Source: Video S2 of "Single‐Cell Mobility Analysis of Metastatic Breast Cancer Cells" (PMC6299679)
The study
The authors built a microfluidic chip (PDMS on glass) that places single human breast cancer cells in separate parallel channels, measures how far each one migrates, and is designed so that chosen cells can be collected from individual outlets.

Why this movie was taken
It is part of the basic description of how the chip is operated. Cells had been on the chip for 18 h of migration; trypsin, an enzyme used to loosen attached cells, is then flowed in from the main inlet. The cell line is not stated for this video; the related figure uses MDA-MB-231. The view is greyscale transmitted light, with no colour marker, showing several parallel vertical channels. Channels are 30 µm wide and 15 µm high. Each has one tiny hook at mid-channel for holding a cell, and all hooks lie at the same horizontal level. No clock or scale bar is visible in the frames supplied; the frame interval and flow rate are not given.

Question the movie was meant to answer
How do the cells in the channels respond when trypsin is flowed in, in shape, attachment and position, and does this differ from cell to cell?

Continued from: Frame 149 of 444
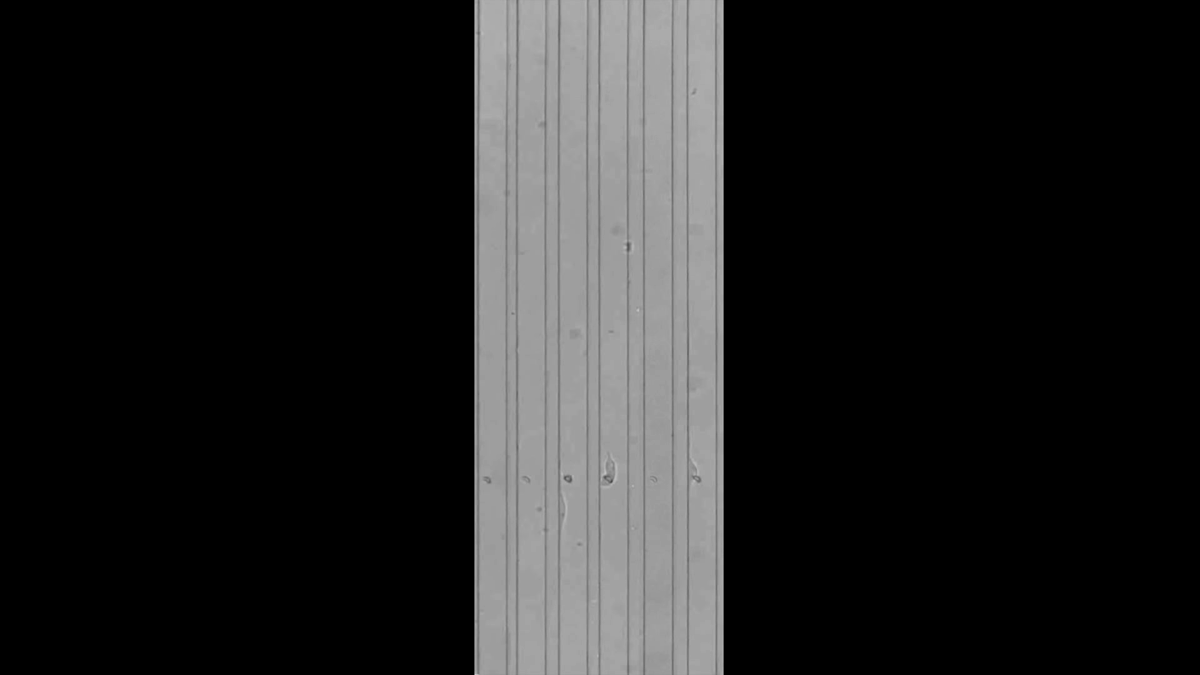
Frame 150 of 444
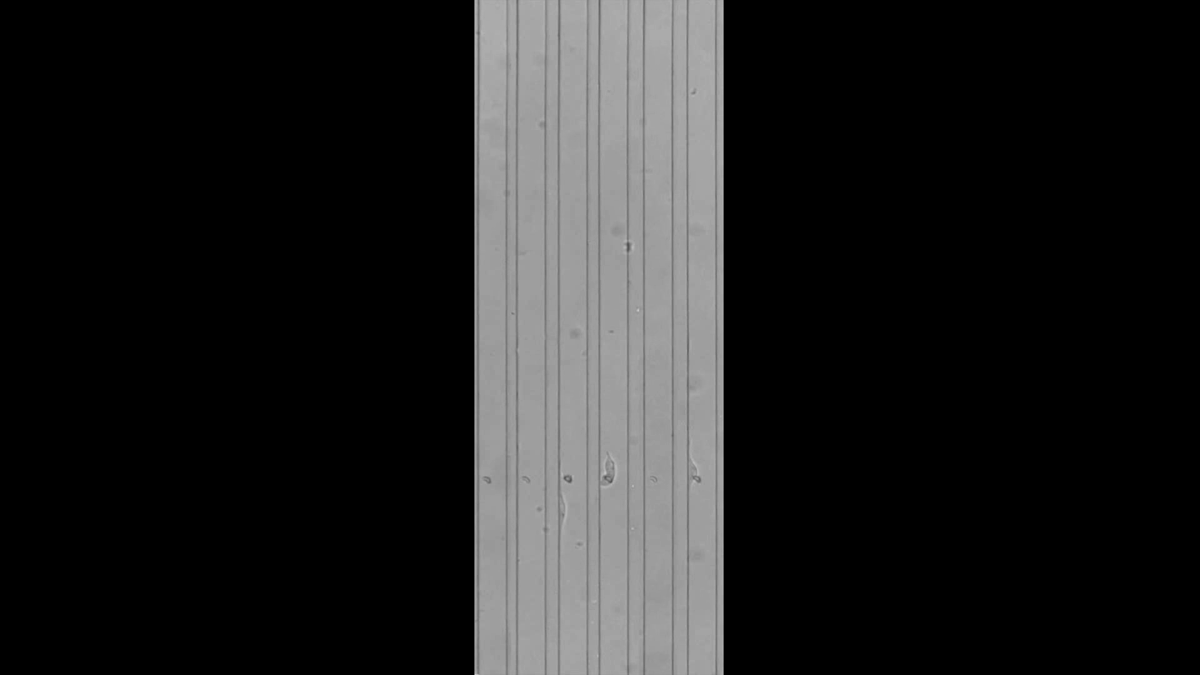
The three holdouts keep their grip over this single-frame step, and none rounds up, slides or lets go. The sixth-channel cell's fine tail can be followed along the wall again now that the image is sharper, which confirms that it had only faded from view and that this cell still has its extended contact. The third-channel cell keeps its bowed free edge and both tapered ends against the wall, with the same small dark spot inside. Its cortex has therefore not yet pulled either end in, as it probably would if the contacts there were failing.

The fourth-channel cell stays draped over its hook with its thin end extended, so the balance between the post, any flow and any leftover adhesion is unchanged. The plateau continues, but one frame adds little to the question of whether these cells truly adhere more strongly or simply meet less trypsin or weaker flow.

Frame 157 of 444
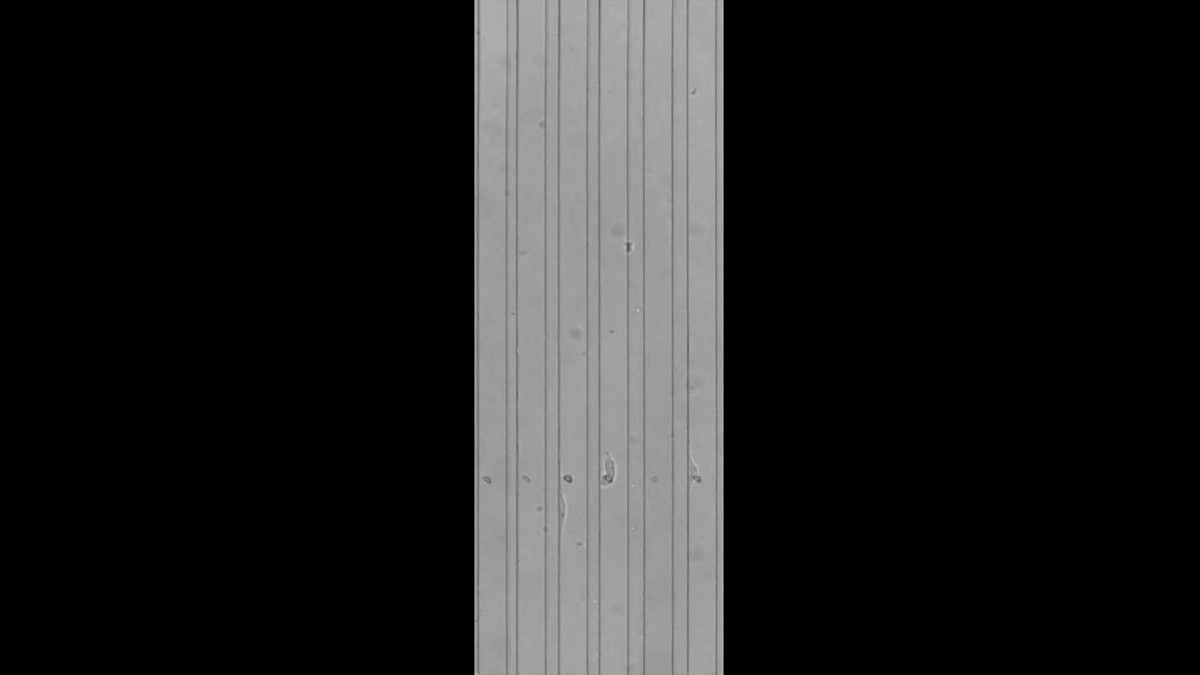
The three remaining cells change little over these seven frames, so the plateau in release continues. The third-channel cell keeps both tapered ends on its wall, and the sixth keeps its fine tail running along the wall from its hook. Neither has slid or started to round, which means whatever contacts they have left still balance cortical tension and any drag. The fourth-channel cell stays draped over its hook with its thin end the same length.

Trypsin may still be cutting the holdouts' bonds without visible effect, since a cell can lose many adhesions before the last few fail together. It is equally possible that little fresh enzyme or force is reaching the third and sixth. The streak seen shortly before shows flow in the fourth channel, but nothing is seen travelling along any channel during these few frames, so stillness cannot separate these possibilities.

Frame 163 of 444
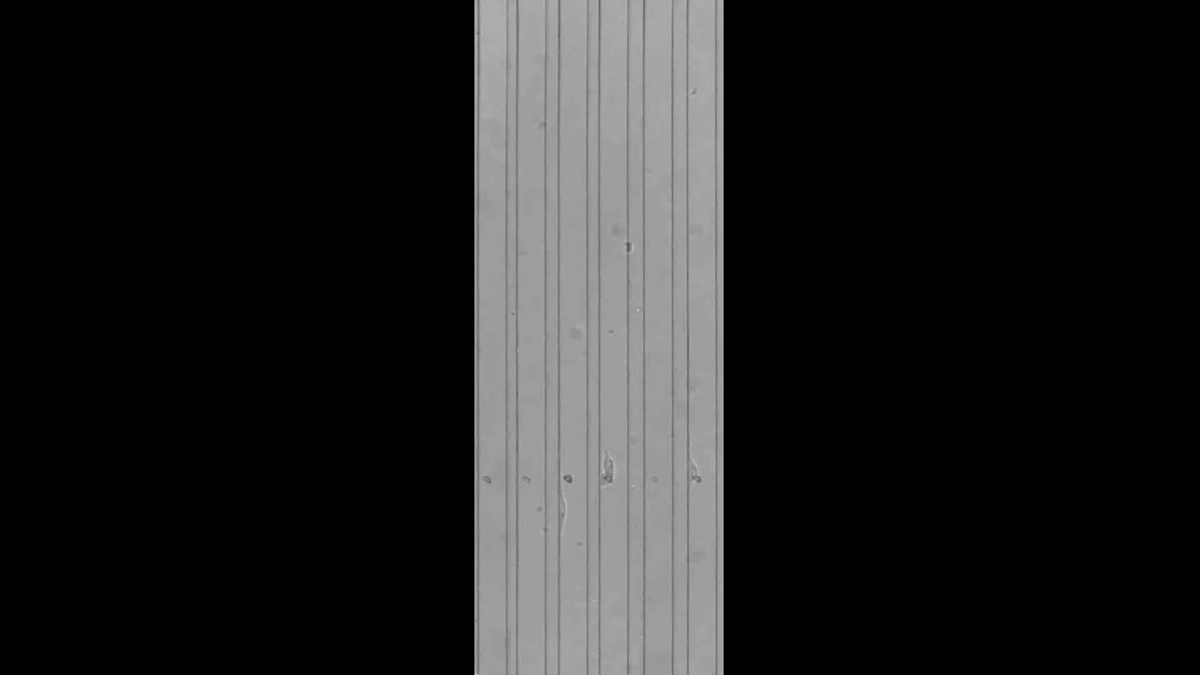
The fourth-channel cell is beginning to work loose from its hook, while the other two hold. Its thin end and body shift another 1 to 2 µm toward the wall, a quicker step than before, and the lobe on the near side of the post narrows as the body lies straighter along the flow. The image is no softer than a few frames earlier, so this is real movement. Flow is probably drawing the cell around the post as its last contacts give or its body deforms. It still has not rounded: a freed cell with an unopposed, contractile cortex would be expected to do so eventually, so flow or a leftover contact probably keeps it stretched, or its cortex pulls only weakly.

The third-channel cell keeps its slender body bowed along the wall, and the sixth-channel cell still spans from its wall to its hook. In both, whatever contacts trypsin has spared continue to resist cortical tension and any drag.

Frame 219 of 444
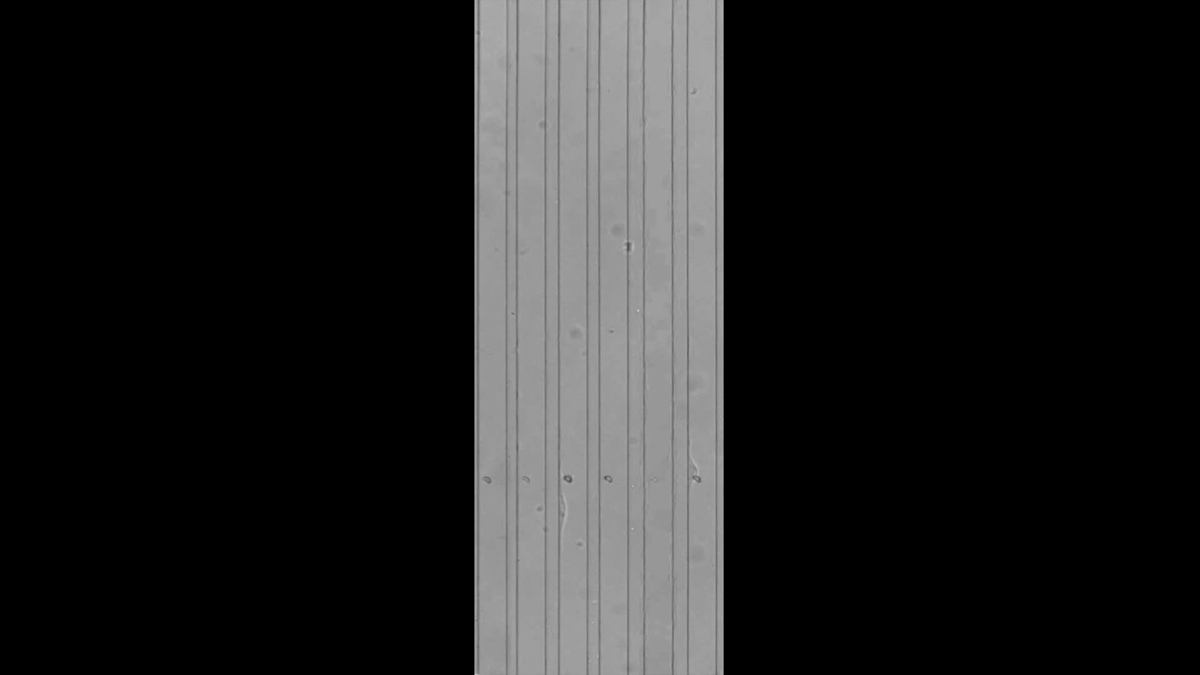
The fourth-channel cell finally slips off its hook and is lost downstream, ending the plateau. The lobe on the near side of the post is drawn around it over about ten frames until the whole body lies beyond it. The cell is then seen free just past the hook, still elongated and curved beside the wall, and in the next frame it is gone. Flow therefore probably pulled it around the post as a last contact failed or its body deformed. This cell left without rounding.

Flow is plainly still running in at least three channels. Later in the stretch, dark streaks, probably cells or debris blurred by fast movement, appear far downstream in the sixth channel and then pass along the fifth and the fourth, each of the last two moving in the direction the freed cells went and covering hundreds of micrometres between views. The sixth-channel cell nevertheless keeps its tapered contact between wall and hook, and the third remains thin along its wall. For the sixth, persistence in a channel with passing material now more strongly suggests resistant adhesion or support from the hook; local force and trypsin exposure remain unmeasured, and no flow marker is seen beside the third.

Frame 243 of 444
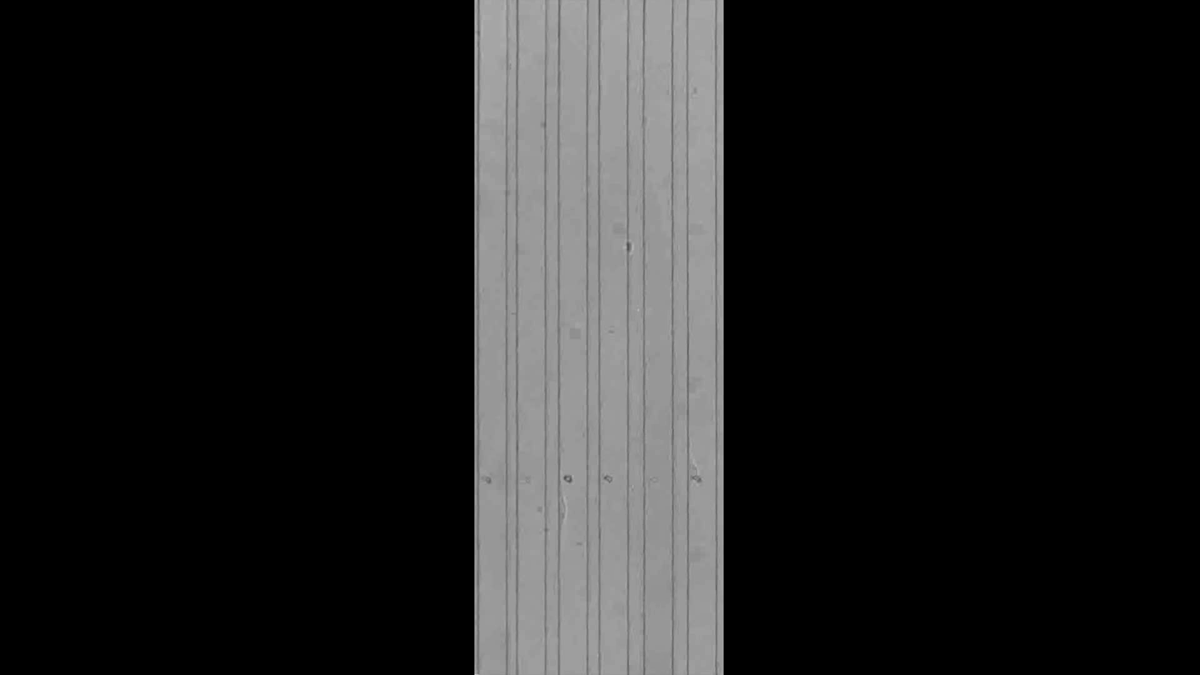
Only the third- and sixth-channel cells remain, and neither gives way over this interval, so release has settled into a second plateau. The third-channel cell keeps its thin, bowed body against the wall with no shortening or sliding, and the sixth still reaches from its wall to its hook. The gradual fading of that cell's tail accompanies softening of the whole image, so it does not show retraction. In both cells, the contacts that survive still outweigh cortical tension and drag.

No cell or streak is seen passing through any channel, so the earlier signs of flow are not repeated and the present force on these cells is unknown. Their persistence still fits stronger or better-shielded adhesion, but this quiet stretch does not add a strong test of it.

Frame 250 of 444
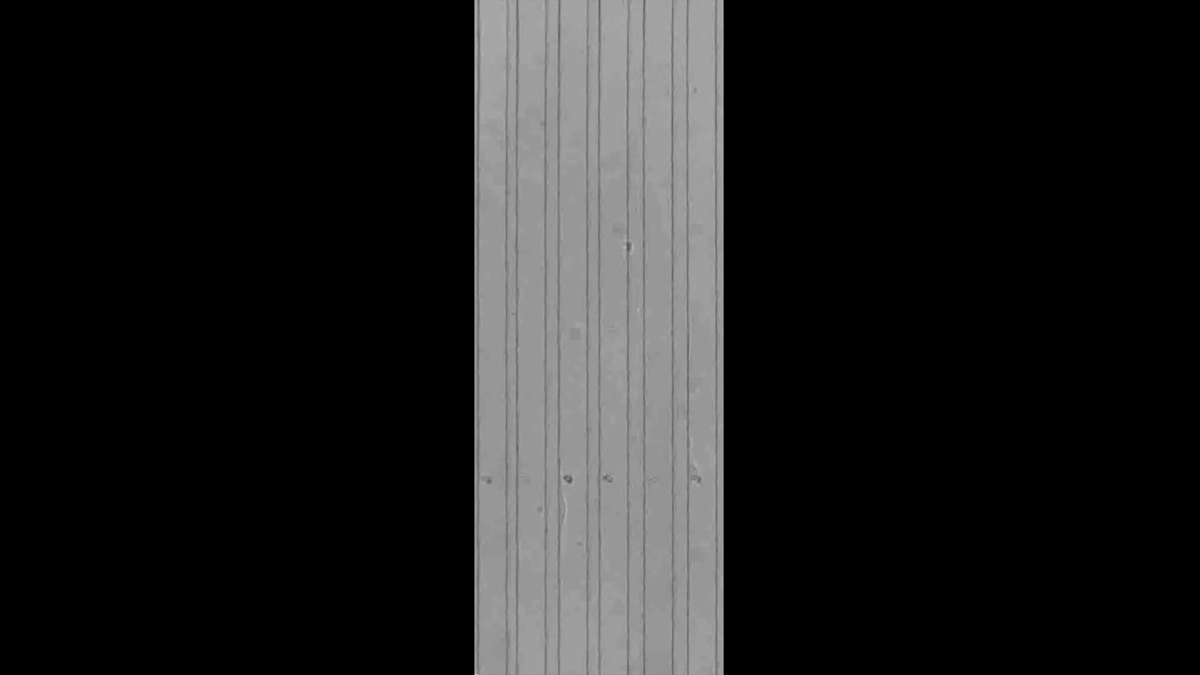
Neither holdout loosens over these seven frames, so the second plateau continues. The third-channel cell keeps its slender, bowed body against the wall, and the sixth-channel cell's free edge still slopes from wall to hook at the same distance from the wall as before. Fine detail is coarser now, so their thin tips cannot be followed reliably and early retraction there could be missed. What can be seen shows that the cortex has not drawn in either cell body.

The four vacated channels stay empty of cells, and nothing is seen passing through any channel. The holdouts' contacts are thus sufficient for whatever force acts now, but this short quiet stretch cannot show whether they are unusually strong or only weakly challenged.

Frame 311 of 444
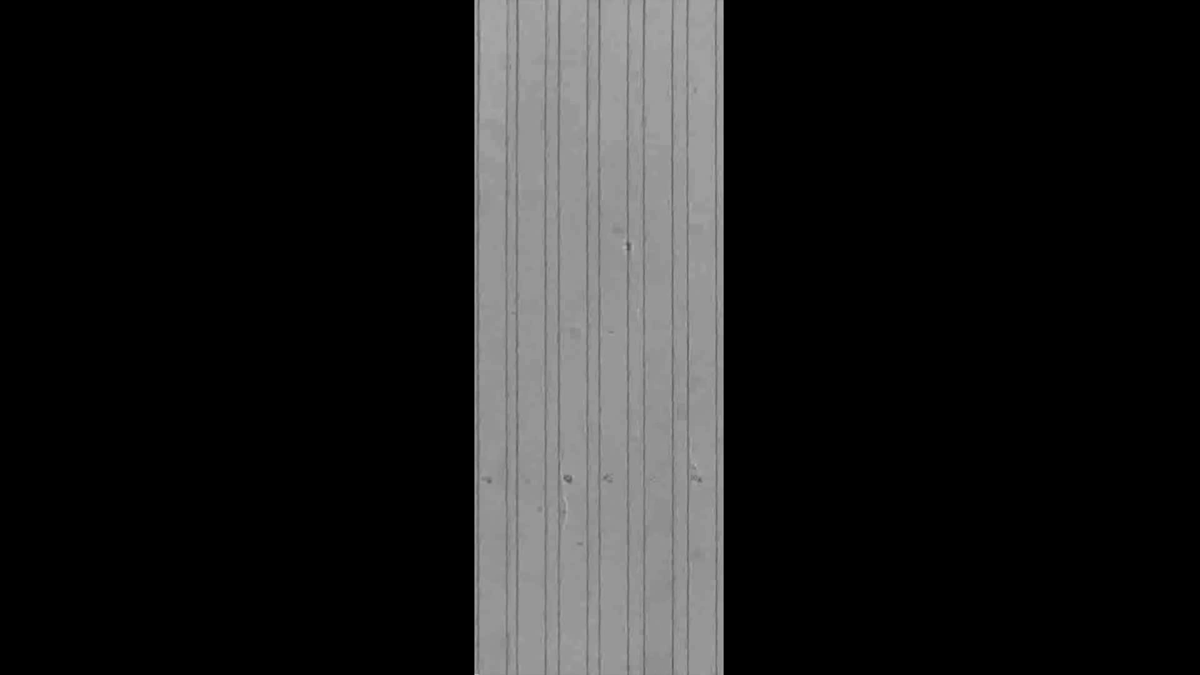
Neither remaining cell lets go over this longer interval, so the second plateau continues. The third-channel cell still lies bowed against its wall, and the sixth still reaches from its wall to its hook, so their surviving contacts outweigh cortical tension and whatever drag is present.

Toward the end, the dark spot inside the third-channel cell sits perhaps 2 µm closer to the hook, its far tip looks slightly shorter and its body less smooth. This could be the first slip of a cell whose adhesions are failing. However, the hooks have lost contrast too, so softening of the image could explain it, as it could the broken pale edge of the sixth cell, and no retraction can be claimed yet.

The two cells have now stayed on well past the loss of the fourth, which widens the spread in release times. A single dark streak appears briefly in the sixth channel just beyond its hook, probably a cell or debris on its way downstream, and the sixth cell looks no different afterwards. It is therefore probably still exposed to flow and resisting it; its strength there, and the flow past the third cell, remain unmeasured.

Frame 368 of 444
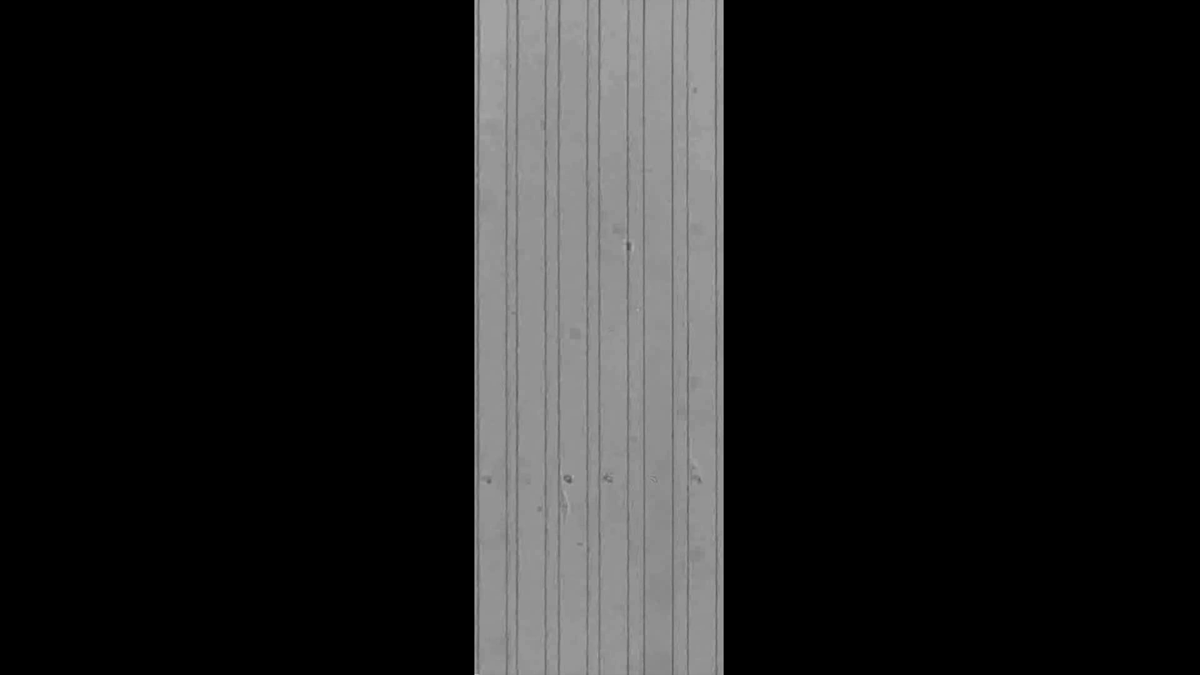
The third-channel cell is starting to give way, while the sixth still holds. The dark spot inside it, which kept its place through most of the movie, moves roughly 8 µm toward the hook during this stretch, and the body thickens and leans a little farther from the wall. A thin tip still trails along the wall behind it. Its grip is therefore probably slipping: trypsin has left too few contacts to hold the body against cortical pull or flow, while its ends keep it from leaving. The view is coarse, so the distance is approximate, but the shift is larger and more consistent than the changes in sharpness.

The sixth-channel cell's pale edge and fine tail become traceable along the wall again during this stretch, before fading once more. The break-up noted earlier was therefore an image effect, not the start of retraction.

No cell is seen travelling through any channel, so the force on these two cells remains unknown. Their long persistence fits stronger or better-shielded adhesion, but weaker flow or less active trypsin could also explain it.

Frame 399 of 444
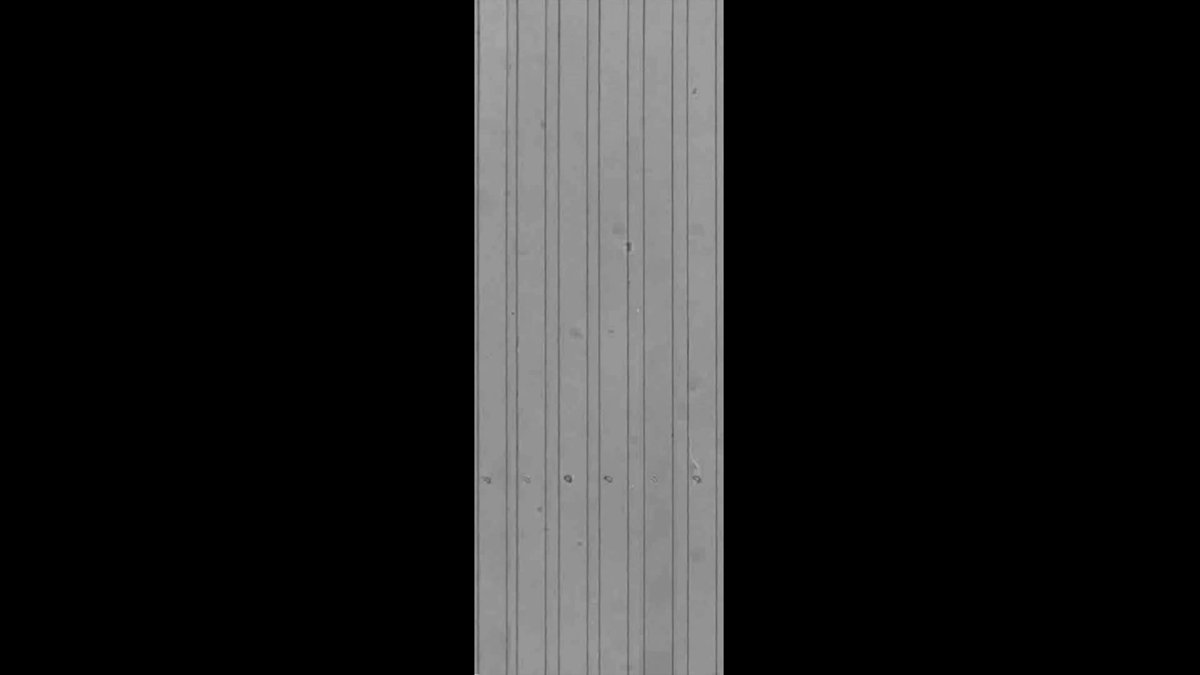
The third-channel cell finally lets go, ending the second plateau and leaving only the sixth attached. The slow creep toward the hook comes first; then its far end lifts off the wall and swings into the channel, while the end nearest the hook still holds. The cell hangs in this way for a few frames and then breaks away. In the next two frames a faint body appears progressively farther along the same channel, in the direction the other cells went, and is probably this cell being carried off. A long hold, a slow slip and then sudden loss fit trypsin thinning the contacts until the last few fail together, the far end first, with cortical pull or flow completing the release. Like the fourth cell, it did not visibly round into a ball first.

The sixth-channel cell still bridges wall and hook. It now looks like a thin, pale strand near the post, perhaps stretched, but the image sharpened at the same time, so thinning cannot be claimed.

